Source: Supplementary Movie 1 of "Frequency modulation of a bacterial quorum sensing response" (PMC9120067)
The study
Quorum-sensing bacteria release small signal molecules (autoinducers). In S. meliloti these are made by the enzyme SinI; transcription of the sinI gene requires the activator SinR and is enhanced by the autoinducer receptor ExpR. The authors use time-lapse microscopy of single cells and colonies to study how sinI expression is controlled.

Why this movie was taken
It follows sinI promoter activity in a microcolony of an expR- strain, which lacks the receptor and therefore its positive feedback. Cells grow on an agarose pad at 30 °C. Left: mVenus fluorescence driven by the sinI promoter, false-coloured with the 'red fire' lookup table (dark blue is low signal). Right: phase contrast of the same colony. mVenus is a stable protein, so brightness reflects past as well as current expression. The strain also carries other reporters, which are not shown. According to the methods, images were taken every 20 min; no clock or scale bar is visible in the frames seen.

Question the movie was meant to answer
How is sinI promoter activity distributed among the cells of a growing colony, and how does it change over time?

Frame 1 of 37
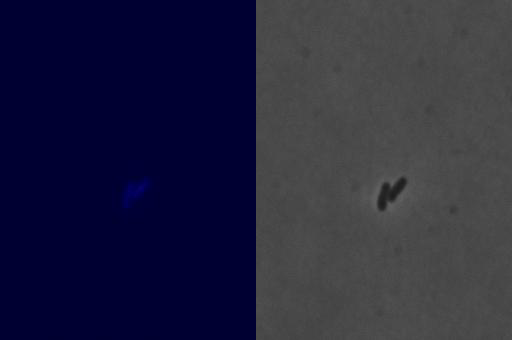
These two rod-shaped S. meliloti cells are founding a microcolony with their sinI promoters showing little accumulated output: mVenus is only faintly above background in both, with no clear difference between them. The cells touch at an angle, so they are probably sisters from a recent division, though that division was not filmed.

Normally SinR activates sinI transcription, SinI makes the autoinducer, and autoinducer-bound ExpR enhances sinI transcription further, so signal begets more signal. Without ExpR that loop is open. The cells can still make autoinducer, but it cannot feed back through the receptor, leaving SinR-dependent expression exposed. The experiment asks whether this basal activity is a low, even trickle in every cell or arises unevenly, in some cells at some times.

Because mVenus is stable, it is lost mainly by dilution as cells grow and divide. The faint signal could therefore be weak ongoing transcription, protein inherited from before imaging, or partly autofluorescence; one frame cannot separate these. If the promoter stays silent, growth should dim the cells. Rare bursts of transcription should instead brighten individual cells, and their descendants should inherit the protein, marking related cells as a group. A steady trickle would keep all cells similarly dim.

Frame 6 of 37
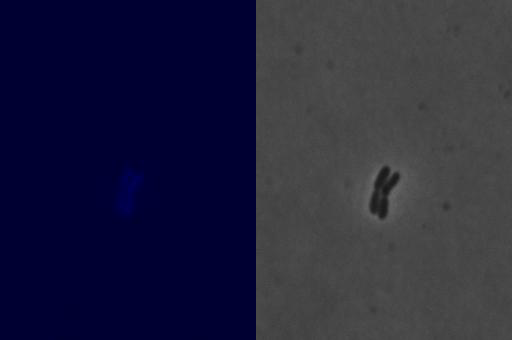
Both founders have put their resources into growth and are now dividing, while the sinI promoter gives no visible burst. Over five intervals, about 100 min if imaging was every 20 min, the pair's outline grows by about three quarters as each rod lengthens and slides along its neighbour. Constrictions are clear near the middle of both in the latest frame. This close timing supports the idea that they are sisters, although whether the daughters have fully separated cannot be resolved. In other work, S. meliloti elongates at the new pole generated by division (PMC7327166, PMC7822825) and then divides at midcell; neither machinery is labelled here.

The mVenus signal stays faint and similar in both cells, and is about a third weaker than at the start. Growth alone would remove slightly more than that, so diluting an inherited stable protein is enough to explain the fading, without appreciable bleaching. A very low SinR-dependent trickle remains possible, but neither lineage has yet shown a burst large enough to stand out.

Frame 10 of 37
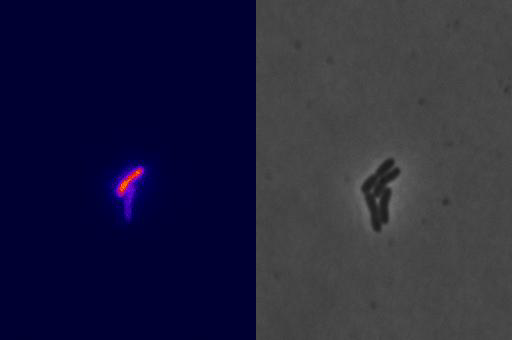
One founder's lineage has fired its sinI promoter while the touching lineage stays dark, so basal activity here comes as a discrete burst rather than an even trickle. In the first interval after frame 6, mVenus appears in both daughters of that founder, somewhat more in one. Over the next two intervals that daughter's level triples, then gains little more by frame 10. Its sister gains a little more in the first interval and then holds at roughly a quarter of the bright cell's level as it elongates.

The paired onset suggests that transcription began in the mother before its cytoplasm was fully partitioned, and that both daughters inherited mRNA or protein. Synthesis then probably continued mainly in one; separate bursts of different size remain possible. mVenus maturation delays the signal, so firing may already have begun when frame 6 looked silent.

These touching cells share nearly the same surroundings, and one dark daughter of the other founder has already divided again by frame 10 without brightening. The difference therefore probably arises inside the cell, perhaps from chance SinR availability or promoter binding; SinR is not shown here. ExpR feedback cannot explain it, because these cells lack ExpR.

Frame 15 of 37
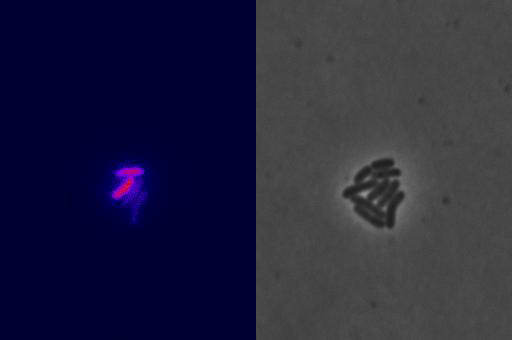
The sinI burst has stopped building, and growth is now spreading its product through a family of cells. The brightly labelled cell holds its mVenus level briefly while constricting, so late synthesis or maturation of existing mVenus probably still offset dilution at first. By frame 13 it has resolved into two daughters, both of which inherit the strong signal. They then elongate and dim over the next two intervals, while the total mVenus of the pair stays nearly constant. That is what dilution alone predicts: transcription has fallen to little or nothing, and bleaching is too small to notice.

One daughter is brighter from birth by about a fifth, and it remains so. The protein should have mixed within the mother, so the inequality suggests a little late synthesis on one side of the closing septum, although a small tilt or focus difference is possible. The weakly labelled sister also divides around frame 12, and its descendants' signal becomes fainter and more spread out.

The other founder's descendants multiply alongside yet stay dark. Two bright cells therefore record one ancestral burst, not two fresh activations, and nothing suggests that it triggered neighbours, consistent with the missing ExpR response.

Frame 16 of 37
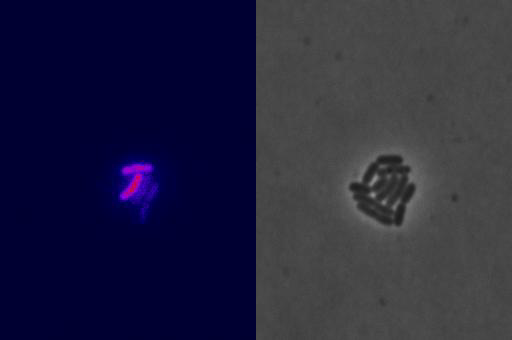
The cells are still diluting the old sinI burst through growth, with no sign of a new one. Over this single interval both strongly labelled sisters lengthen, and their mVenus becomes more spread out and somewhat weaker, especially in the one lying across the end of the other. The total in each sister is about the same as when it was born, which is the expected behaviour of a stable protein in an enlarging cell whose promoter is now nearly quiet. The dimmer sister remains about a quarter below the other, close to the difference they were born with, so the gap is inherited rather than maintained by fresh expression.

In the weakly labelled lineage, a long cell at the colony edge now appears as two rods, and faint signal continues in both, fitting partition of inherited mVenus rather than fresh activation. Neighbouring cells pressed around the bright pair remain dark, so contact with or closeness to a cell that has fired has still not visibly induced sinI expression in this expR- background.

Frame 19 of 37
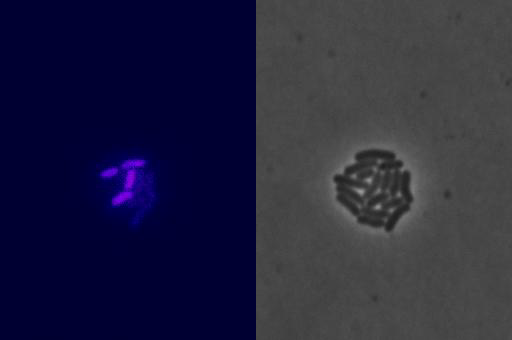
The ancestral sinI burst has now passed to a third generation, as both strongly labelled sisters divide at nearly the same time. Each is still one long rod at frame 17 and resolves as two by frame 18, about five intervals (100 min at 20 min per frame) after the sisters themselves separated. All four daughters carry clear mVenus, so each septum split an already mixed cytoplasm.

Division alone would not lower mVenus concentration. The cells dim because volume increases, and they do so before, during and after septation, while the family's total signal changes by less than about 10%. The inherited difference also survives: the two daughters of the dimmer sister still carry about a fifth less than the two daughters of the brighter one, so each branch keeps the level it started with and growth thins both at the same rate.

The weakly labelled relatives are sinking toward background, and the other founder's descendants stay dark. As the colony packs into a rounder patch, growth pressure probably pushes one labelled daughter away from its sister, so kinship, rather than position, still predicts who is bright.

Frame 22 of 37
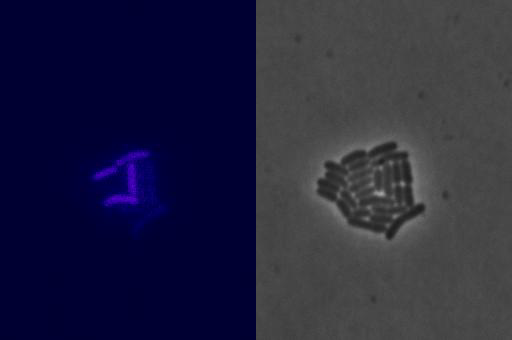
The four heirs of the sinI burst are still growing their inheritance thinner, and no cell has fired again. Each elongates by roughly half over three intervals (about 60 min at 20 min per frame), while its mVenus falls gradually and in step with the other three. The colony enlarges about 1.4-fold in the same time, so growth alone should leave about two-thirds of the original concentration, and about two-thirds is what remains. The family's total mVenus is nearly what it was when the burst ended. The promoters in these cells have therefore been essentially silent for some 240 min, and bleaching has been minor.

The unlabelled lineage is equally active in growth: a long rod at the colony edge divides, and both daughters stay dark, so passing through division does not itself switch the promoter on. The weakly labelled relatives fade close to background.

Elongating rods fill much of the space between cells and align into parallel packs, probably through mutual pushing. This tighter packing still brings no visible sinI response in neighbours.

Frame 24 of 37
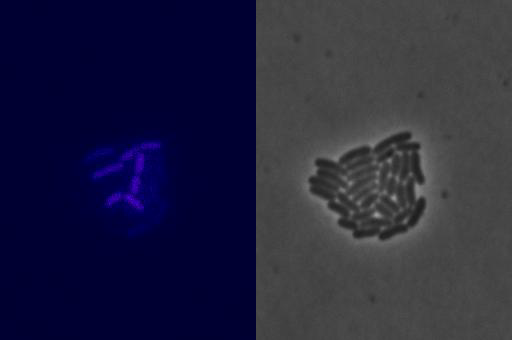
A previously dark cell now appears to be switching on its sinI promoter: mVenus becomes faintly visible in frame 24 in a rod on the colony's outer edge, with no comparable signal one interval earlier. About one unlabelled rod separates it from the nearest labelled cell. Followed back through the preceding divisions, it descends from the other founder, so inheritance cannot explain the gain. A second independent burst fits best, with chance SinR-dependent activation followed by a maturation delay. Its own sister, next along the edge since their division about four intervals ago, stays dark. The signal is still weak, and later frames must show whether it builds.

Meanwhile the old burst enters a fourth generation. The lower labelled rod resolves into two by frame 23, and two others by frame 24, five to six intervals after their own birth, while the fourth remains undivided, so synchrony is loosening. Seven related cells now share the fading protein. A faintly labelled edge rod also divides, and its daughters swing apart along the margin as the colony pushes outward.

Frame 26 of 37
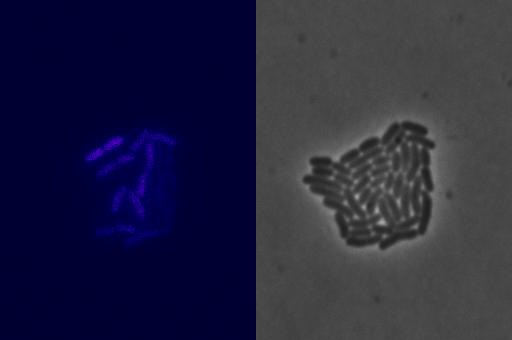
A second sinI burst is now confirmed: the outer-edge rod that was only faintly labelled at frame 24 makes mVenus quickly enough to outpace dilution, reaching the old family's level within one interval and clearly exceeding it by the next. By frame 26 it has resolved into two similarly bright daughters, so most synthesis or maturation probably preceded or overlapped septation. The dark rods beside it stay dark.

Two more activations may be starting across the colony, in neighbouring pairs. Two end-to-end rods just inside the margin, probably new sisters, gain mVenus about threefold from near background between frames 25 and 26, one more than the other. Beside them, two edge cells from the weakly labelled branch of the first burst roughly double their signal. Dilution of inherited protein cannot explain either rise. The inner pair probably descends from the other founder, so a recent common ancestor that fired is unlikely; a shared local condition or chance remains possible. The distance from the second burst argues against local spread, and growth is no slower than before. More cells simply offer more chances for rare firing.

Meanwhile the last undivided heir of the first burst splits, giving eight relatives, which keep dimming as they elongate.

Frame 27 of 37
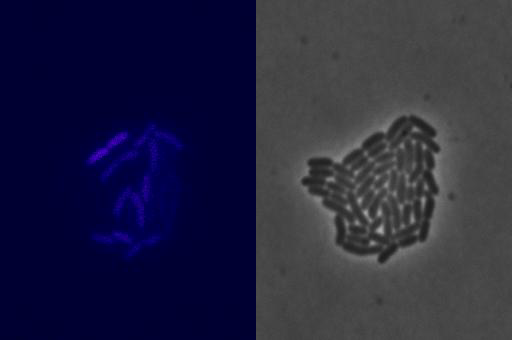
The second sinI burst is still paying out: its two sister cells on the outer edge lengthen over this interval, yet their mVenus holds or rises slightly instead of thinning. Synthesis, or maturation of protein already made, must therefore still match dilution by growth. The first burst's eight heirs, growing in the same colony, mostly keep fading.

Across the colony, the end-to-end rods suspected of a third activation strengthen by roughly a further 40%, and one remains brighter, so real synthesis is now more likely. Just beside them, the two edge sisters that doubled in the previous interval now gain only slightly as they pivot apart; holding that level while growing still requires some new protein. These adjacent pairs probably belong to different lineages, so their near-simultaneous onset reflects chance or a shared local condition rather than one ancestor that fired. ExpR feedback is unavailable to link them.

A long rod on the opposite margin from the fan of dark cells divides without brightening, so division alone still does not trigger the promoter.

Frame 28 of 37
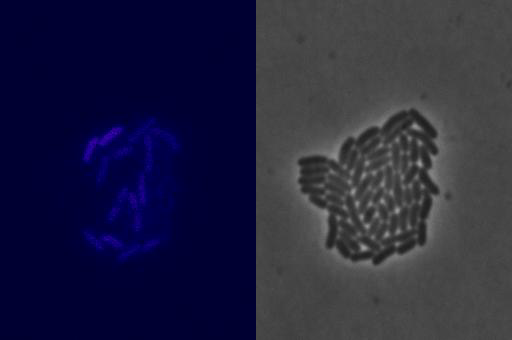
The second sinI burst is now past its peak. Its two sister cells on the outer edge lengthen and pivot apart, one swinging around the margin, while their mVenus concentration drops by about a fifth. The total across the two cells still rises slightly, so some protein is probably still being made or maturing, but no longer enough to offset dilution.

The suspected third and fourth activations do not become brighter. Those two neighbouring pairs keep elongating and turning with roughly unchanged signal. Holding steady while growing still implies some synthesis or maturation, but less than at the height of the second burst, so event size varies widely between cells.

The first burst enters its fifth generation: one interior heir clearly resolves into two, and two others probably do, about four to five intervals after the previous round. Fading is now uneven, with heirs near the colony tip dimmer than those in the interior. Faster growth at the edge or slight residual synthesis inside could explain this. A long dark edge rod also divides, and both daughters remain dark.

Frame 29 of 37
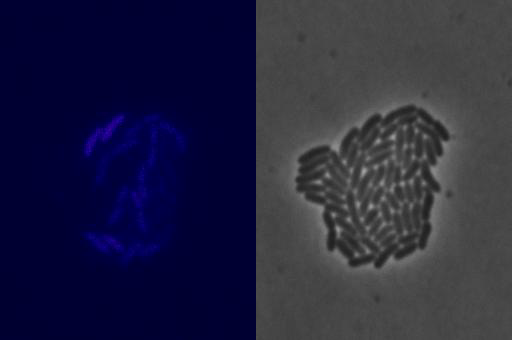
The second sinI burst has stopped adding product and is now being diluted. Its two sisters on the outer edge keep elongating and sliding past each other, while their mVenus falls by about a tenth, close to what one interval of growth should remove. Their combined total no longer rises, so little new protein is being made or maturing. They still stand out because they fired later than the first family and have had less time to thin.

The first burst's heirs are fainter and more diffuse, especially toward the colony tip, so their promoters are probably close to silent. The weaker labelled pairs on the far side also soften slightly, with one cell still brighter, and do not build into a large burst.

A long rod at the tip's edge resolves into two, and a dark one on the lower flank appears to do so as well without gaining signal. The dark fan of cells splays further but stays unlabelled, so firing remains confined to a few lineages.

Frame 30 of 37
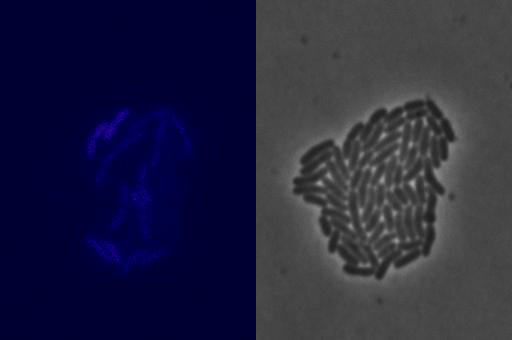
The second sinI burst keeps thinning by growth: the two sisters on the outer edge lengthen and slide further past each other, and their mVenus falls by about another tenth while their combined total stays nearly constant. That matches dilution of protein already made, so continued SinR-dependent transcription need not be assumed.

Most heirs of the first burst also keep fading. A small cluster of short rods mid-colony, among those heirs, stands out from its labelled relatives, but its own level does not rise; it fades a little more slowly than they do. Labelled relatives crowded side by side, or tilted out of plane, add their light together there, which probably explains the contrast; slight residual synthesis cannot be excluded.

The weaker labelled pairs at the opposite margin soften slightly. Division continues regardless: a long rod along the tip's edge now resolves into two, and the dark pair on the lower flank is clearly separate. At the flank opposite the fan, one cell in the edge file begins to look dense and blunt, probably tipped upward by its neighbours. The dark fan still spreads without detectable sinI induction.

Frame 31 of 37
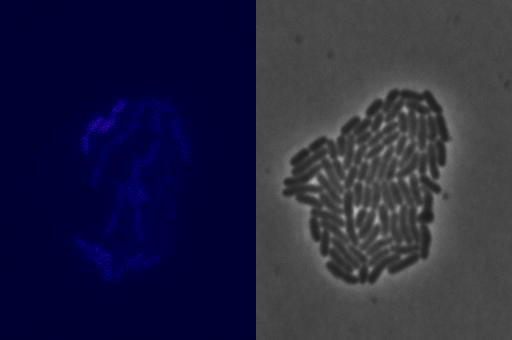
The second sinI burst is now passing to the next generation. Both labelled sisters on the outer edge, long rods at frame 30, appear to resolve into two, about five intervals (100 min at 20 min per frame) after their own birth. Their mVenus runs across the resulting group of about four short rods at close to its previous level, and the family's total is unchanged. The septa therefore partitioned stable protein without diluting it. The clumped rods overlap in their glow, which may hide this interval's small dilution; no new synthesis is needed.

In mid-colony, the compact cluster of first-burst heirs softens as its short, tilted rods swing into an upright row. Growth pressure probably drives this turning, and the falling signal gives no support for renewed firing there.

The long rod at the upper edge of the fan also divides, and both daughters stay dark. The weaker pairs at the far margin show no rise, so no new activation is evident.

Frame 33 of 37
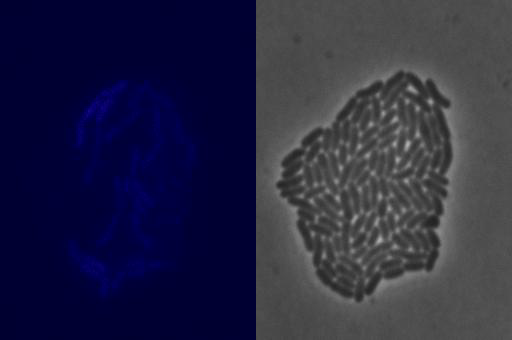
Dilution continues to run down the second sinI burst. Its four descendants on the outer edge lengthen and slide into a more parallel arc, while their mVenus weakens in frame 32 and again in frame 33, until they only modestly exceed the weakly labelled group at the far margin. The level falls by about a third, whereas two intervals of growth should remove a little under a quarter. The family's total barely changes, however, so protein is being spread over more cell volume rather than lost. The extra fall probably comes from the rods uncrowding, so that their glow no longer overlaps. The far group dims at the pace of growth.

Growth has not slowed: the colony enlarges by about 13% per interval, as before. Several long rods in the dark fan and in the lower packs divide, and their short daughters turn and fill the gaps between neighbours. None gains visible mVenus, so this wave of divisions brings no new firing, and output again rests on fading inheritance within a few families.

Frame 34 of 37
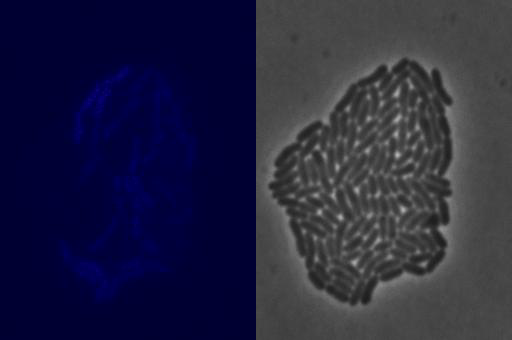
The colony spends this interval growing, and the sinI promoters show no new firing. The second burst's descendants spread along the outer edge and their mVenus falls by about 12%, the amount that this interval's growth should remove. A stable protein in cells with a quiet promoter behaves in this way, although a very small residual output could hide at this signal level.

In mid-colony, a row of upright rods that includes faintly labelled heirs of the first burst appears to resolve into two stacked tiers of short cells. Several neighbours probably divided close together, as expected of recent relatives, and faint mVenus persists across them.

Their growth adds pressure, and the colony yields by lengthening toward its tip and pushing the unlabelled fan outward. The fan stays dark, so the crowding reached here still does not recruit cells without ExpR.

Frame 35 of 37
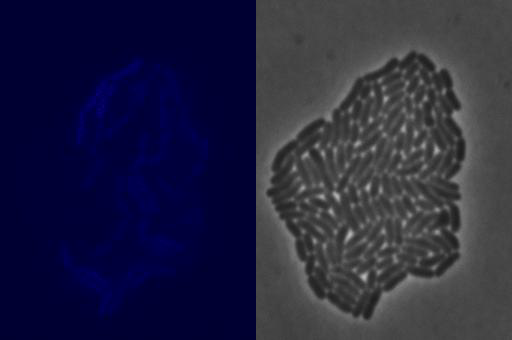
The colony keeps growing at its early pace while most sinI promoters stay quiet, but one weak patch may be the start of new firing. Its outline lengthens and widens by 8-9% each, about 14% more area in one 20 min interval, the same rate as at the start. Nutrients and crowding therefore do not yet visibly limit growth. Stable mVenus should thin by about 12%, and the softening of the first burst's heirs in mid-colony and of the labelled groups along both margins fits dilution with little or no new synthesis.

The exception lies among horizontally packed rods inside the flank opposite the fan, at the end of a chain of first-burst heirs. There the faint mVenus spreads over longer rods and its summed signal roughly doubles. Growth alone cannot add protein, so a weak activation is possible, although the signal is near the limit of what can be read.

A long dark rod on the flank of the tip appears to resolve into two without gaining mVenus, and the fan remains unlabelled. The dense, blunt cell near the flank opposite the fan persists without a matching mVenus rise. It is probably tilted or partly overlapping another cell, and local squeezing has not visibly triggered sinI in it.

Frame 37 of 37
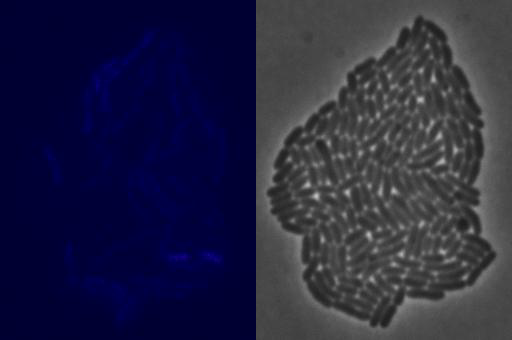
A new sinI burst breaks the quiet: two end-to-end rods near the flank with the dense, blunt cell reach clear mVenus by frame 36, about twice the level of the weak patch seen there in frame 35, and stay bright in frame 37 as growth moves them apart. Dilution cannot raise signal, so transcription probably began earlier, hidden by mVenus maturation. Their matched onset suggests a shared mother that fired before dividing, though separate firing is possible. They lie at the end of a chain of first-burst heirs and may belong to it; if so, an old firing does not prevent a new one. Nearby cells stay dim.

By frame 37, faint mVenus also appears within the previously dark fan, far from that pair. It follows the outline of one long rod, or two end to end, where nothing was detectable one interval earlier. It is probably real, in which case the fan's long silence was chance rather than inability to fire, but one frame cannot show whether it builds.

The blunt cell now looks round and denser, probably pushed upright by its neighbours, without matching mVenus.

Across the movie, sinI activity without ExpR is therefore rare, pulsed and uneven. Inheritance extends each pulse through a family, while growth thins it; more cells offer more chances to fire, without visible spread to neighbours.

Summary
SinR drives sinI transcription in these cells, but without ExpR the autoinducer cannot reinforce it through that receptor. Over 36 intervals (about 12 h at 20 min per frame), two rods grew into a dense colony about 90 times larger in area, doubling roughly every 110 min with no sign of slowing. Both founders stayed faint until about 100 min. One founder's two daughters then gained mVenus at about 120 min, and one brightened steeply until 180 min. After that the family's total mVenus stayed nearly constant to at least 420 min while growth and division spread it, reaching eight descendants by about 500 min. A second burst appeared at about 460 min in an edge rod of the other lineage. Its concentration peaked at 500-520 min, its total levelled off by about 540 min, and its descendants then dimmed at the rate of growth. Weaker gains arose at about 500 min in two neighbouring pairs on the far side. A further pair brightened clearly at about 700 min, perhaps starting at 680 min, and faint signal appeared in the dark fan in the last frame. Neighbours of bright cells generally stayed dark. In other work, sinI expression depends on SinR level (PMC5977203), so SinR availability or promoter binding may set when a cell fires; neither was visible.

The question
SinI promoter activity is uneven: a few cells in both founders' lineages fire in separate pulses while most stay near background. Brightness then follows kinship, because daughters inherit mVenus and growth dilutes it. Frames 7-10 show the first burst, 10-22 its dilution at constant total, 24-28 an independent burst, 26-27 two weaker events, and 35-37 another. The constant totals argue that promoters are nearly silent between pulses and that bleaching is minor. Each large pulse delivers its protein within about 60-80 min. Slow mVenus maturation still blurs when transcription starts and stops, the false-colour scale makes sizes approximate, and a very weak trickle cannot be excluded. One colony gives too few events to measure pulse frequency. In the companion wild-type movie the founder also dims at first, but later almost every cell carries mVenus, at very different levels; this fits more frequent pulsing when ExpR is present, although one colony of each strain is a limited comparison.

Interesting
1. Sister cells often brighten together (frames 7, 26, 36). Firing may begin before division and be inherited as mRNA or protein, or be tied to the cell cycle. Shared inheritance is fairly likely; cell-cycle coupling is speculative. Faster imaging with a destabilised reporter and a replication or division marker would test this.

2. Bursts differ mainly in size: the first family received roughly three times as much mVenus as the second, and the pairs lit at about 500 min received less again, while both large bursts stopped within 60-80 min. SinR level or the number of transcripts made while the promoter is on may vary. I am fairly sure that sizes differ, less sure of the ratios. Raw intensities, mRNA counting and a SinR reporter would help.

3. A cell near the flank becomes dense and blunt from about frame 30 and round by frames 36-37, without matching mVenus. Growth pressure probably tips it upright, but sickness or abnormal shape is possible; confidence is low. Three-dimensional imaging with membrane and viability stains would distinguish these, and softer agarose would test the role of pressure.

